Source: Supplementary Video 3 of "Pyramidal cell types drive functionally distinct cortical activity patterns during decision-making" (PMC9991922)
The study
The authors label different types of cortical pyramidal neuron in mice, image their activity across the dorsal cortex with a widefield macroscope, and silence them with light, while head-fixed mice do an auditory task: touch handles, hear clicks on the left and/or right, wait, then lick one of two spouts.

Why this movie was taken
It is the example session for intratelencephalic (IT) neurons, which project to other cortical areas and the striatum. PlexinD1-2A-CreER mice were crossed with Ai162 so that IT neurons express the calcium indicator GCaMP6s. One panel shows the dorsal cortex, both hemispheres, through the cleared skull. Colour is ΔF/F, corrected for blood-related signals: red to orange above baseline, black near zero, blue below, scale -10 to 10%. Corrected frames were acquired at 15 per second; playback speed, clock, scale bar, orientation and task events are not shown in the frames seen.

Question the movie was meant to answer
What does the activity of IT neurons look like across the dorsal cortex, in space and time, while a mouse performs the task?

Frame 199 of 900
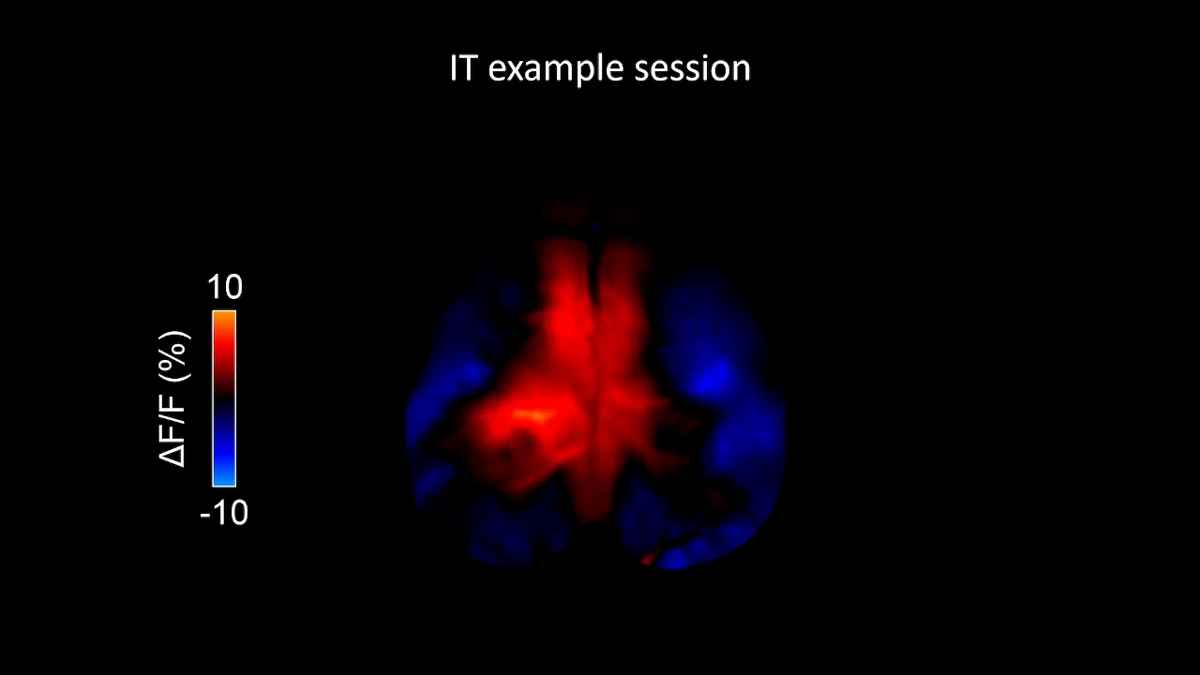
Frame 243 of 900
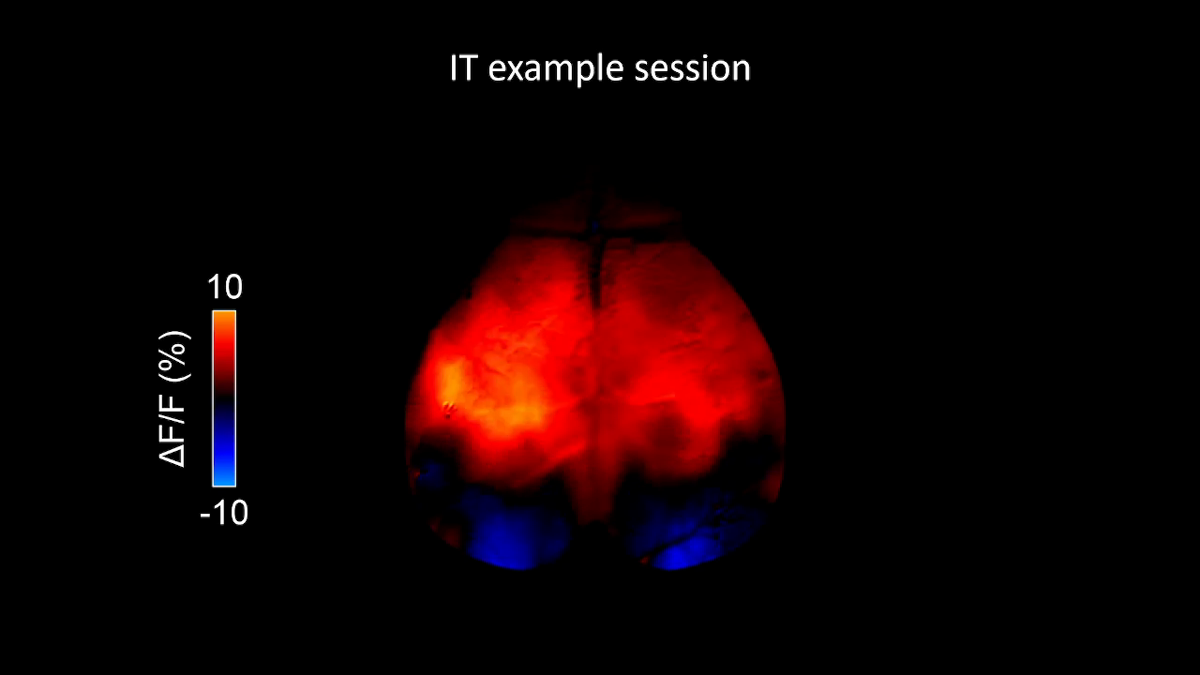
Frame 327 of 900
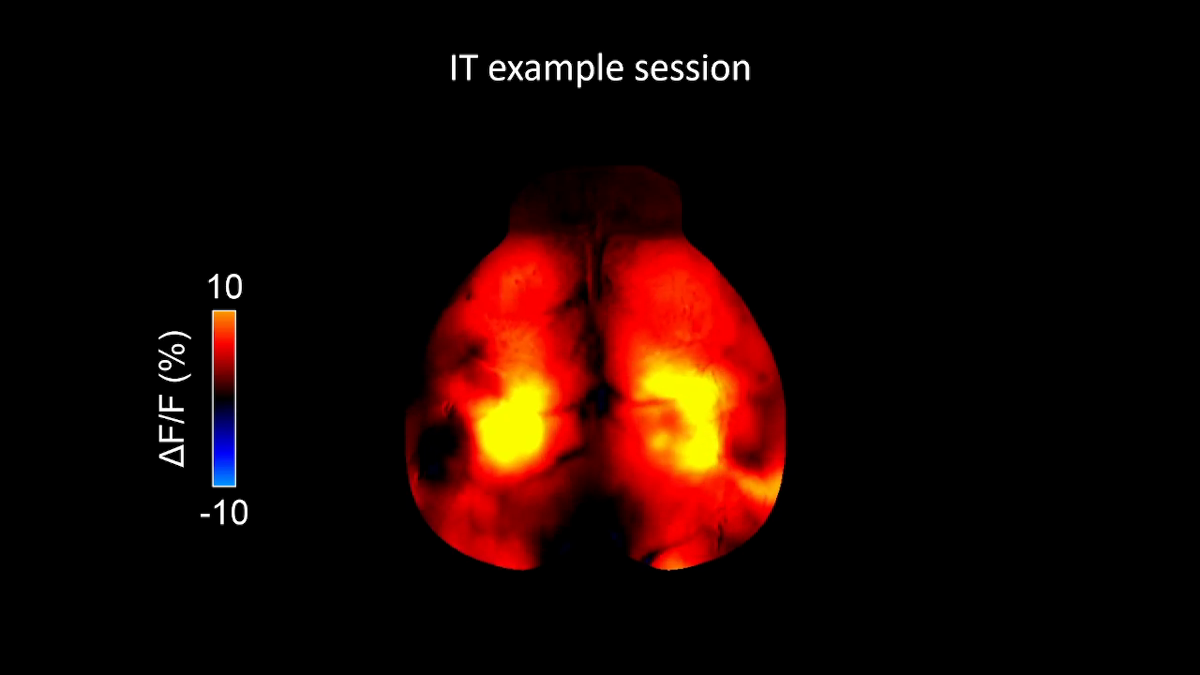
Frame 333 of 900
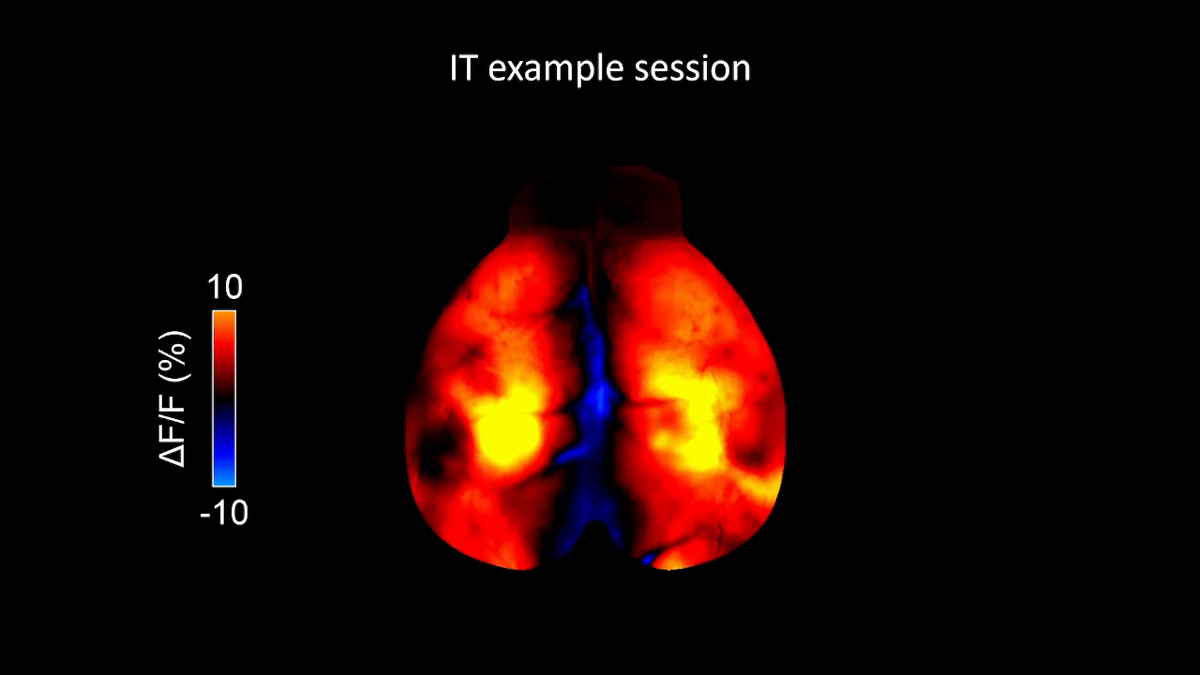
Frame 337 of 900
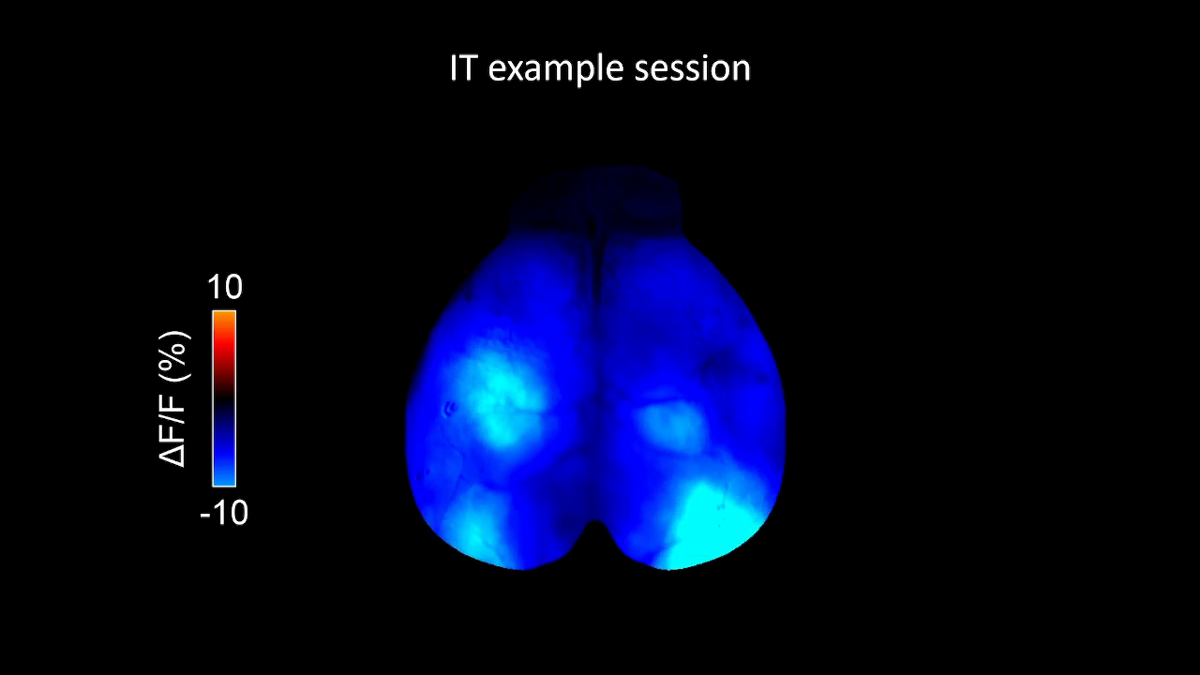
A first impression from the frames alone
The two surges use front and back sensorimotor cores in opposite hemispheres, like a swap of diagonal limb pairs. Seen: late in the first surge (308-333) A's saturated core lies mainly behind the transverse line, while B's activity curves in front of and lateral to the matching posterior site. In the second surge (605-642) A's core lies in front of the line and B's medial core behind it. The arrangement is exchanged, not just lopsided. Known: forelimb cortex lies anterior and lateral to hindlimb cortex, and each represents the opposite body side. Inference: if these cores are forelimb and hindlimb, each surge pairs one forelimb with the diagonally opposite hindlimb, as in postural bracing or stepping, and the second surge uses the other diagonal. The notes record the mismatch at 619 but not this exchange. Only two surges are shown, and saturation hides the true peaks.

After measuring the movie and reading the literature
Crossed cortical pattern seen in two of four surges
In one mouse, the two halves of limb-related cortex leaned in opposite front-back directions in two of four activity surges, once in each arrangement, but display clipping and mismatched timing weaken the swap, and no limb movements came with the movie to explain it.

No paw tracking, limb map, choice label or unclipped data accompanies this movie, so the proposed cause, diagonal limbs, cannot be tested. What can be tested is whether the front-back bias of limb-related cortex truly crosses the midline and reverses.

It does in 2 of 4 surges, once in each arrangement. Late in surge 1, hemisphere A leans back and B comes to lean forward; early in surge 2, A leans forward and B back. The long epochs appear with four ROI placements. The surges belong to separate trials, since the file is spliced at frames 335/337 and 711/713.

Comparison at matched phase is mixed. At the first peak B leans forward in surge 1 and back in surge 2 in 4 of 4 ROI sets, but A is clipped in surge 1 and cannot be judged. At half-rise the full exchange is present in 2 of 4 ROI sets and absent in the other two. The longer first crossing is a second hump, cut by the splice, in which B's core spans both sides of the line and vessel contrast rises. Crossing also occurs outside response surges.

Video 4 proved to be the same session, running longer. Its two added surges show no sustained crossing: one is brief and in 2 of 4 ROI sets, the other has none at the phases sampled, with a short crossing before its rise. Other-mouse movies show crossed moments that depend on ROI. The two sides' front-back contrasts mostly move together (r 0.51-0.77 on unsaturated frames; 0.25 with peak ROIs on all frames).

The cores could be forelimb and hindlimb: the offset ratio, 0.6, is near 0.5 from published coordinates. Yet both lie in or at the edge of the paper's hotspot for initiation, when forepaws touch handles. Choice side is a serious rival, because the paper's IT choice maps alternate in sign across somatosensory cortex and response-period weights nearly vanish after movement correction.

The paper calls activity largely symmetric, plots near-symmetric averages, measures hindlimb without side and does not report crossing. I conclude that transient crossed asymmetry is seen in this one session, ordinary movement variation is the likeliest cause, and a rule linking it to diagonal limbs is unsupported. Sided paw and choice records from the same session would decide.

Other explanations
1. Choice side, with different licking or posture on left and right trials (about 22%). For: the paper's IT contralateral-choice maps contain neighbouring positive and negative patches in somatosensory cortex, including the response period, which could give mirrored opposite biases that reverse with side (inference); response-period weights nearly vanish after movement correction, suggesting movement. Against: the choices here are unknown; averages are nearly symmetric.

2. Diagonal forelimb-hindlimb pairs swapping (about 12%). For: the core offset in surge 2 (16 px back, 10 px medial, ratio 0.6) fits published forelimb and hindlimb S1 coordinates (ratio 0.5). Against: no paw data; both cores lie in or at the edge of the IT hotspot for trial initiation, when forepaws touch handles; sustained crossing absent from both added surges.

3. Clipping, filtering, motion or blood residue creating the exchange (about 11%). For: A clipped in surge 1, vessel contrast at 327-335, a 0.1 Hz high-pass filter. Against: the surge-2 crossing is unclipped at 607-613 in all 4 ROI sets.

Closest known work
PMC9991922 (opened), nearest: same session; movement-dominated, averaged near-symmetric activity and sign-alternating choice weights. Left as new: a single-trial crossed front-back bias, 2 of 4 surges in one mouse, without a cause.
PMC10097678 (opened): widefield imaging of passive forelimb displacement with contralateral forelimb S1 and M1 activation, plus forelimb and hindlimb coordinates. One limb, no pairing.
PMC7527236 (search abstract only): diagonal limb pairs in rat stepping; spinal, no cortex imaging.
PMC8387156 (search abstract only): bimanual pedal presses and the two motor cortices.
PMC6768091 could not be opened, so it was not tested.

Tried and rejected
My first reading, that matched first peaks show no exchange, is withdrawn: B flips in 4 of 4 ROI sets, A is clipped, and the half-rise test gives 2 of 4. Saturation as the whole cause: rejected for surge 2, unclipped at 607-613 in 4 of 4 ROI sets; not rejected for surge 1's first peak. ROI choice as the cause: rejected for the long epochs, not for 243. Video 4 as an unsaturated copy: failed, it clips more; its first registration was wrong and redone. Other-movie traces ran out of memory and were redone. One continuous recording: rejected, two splices.

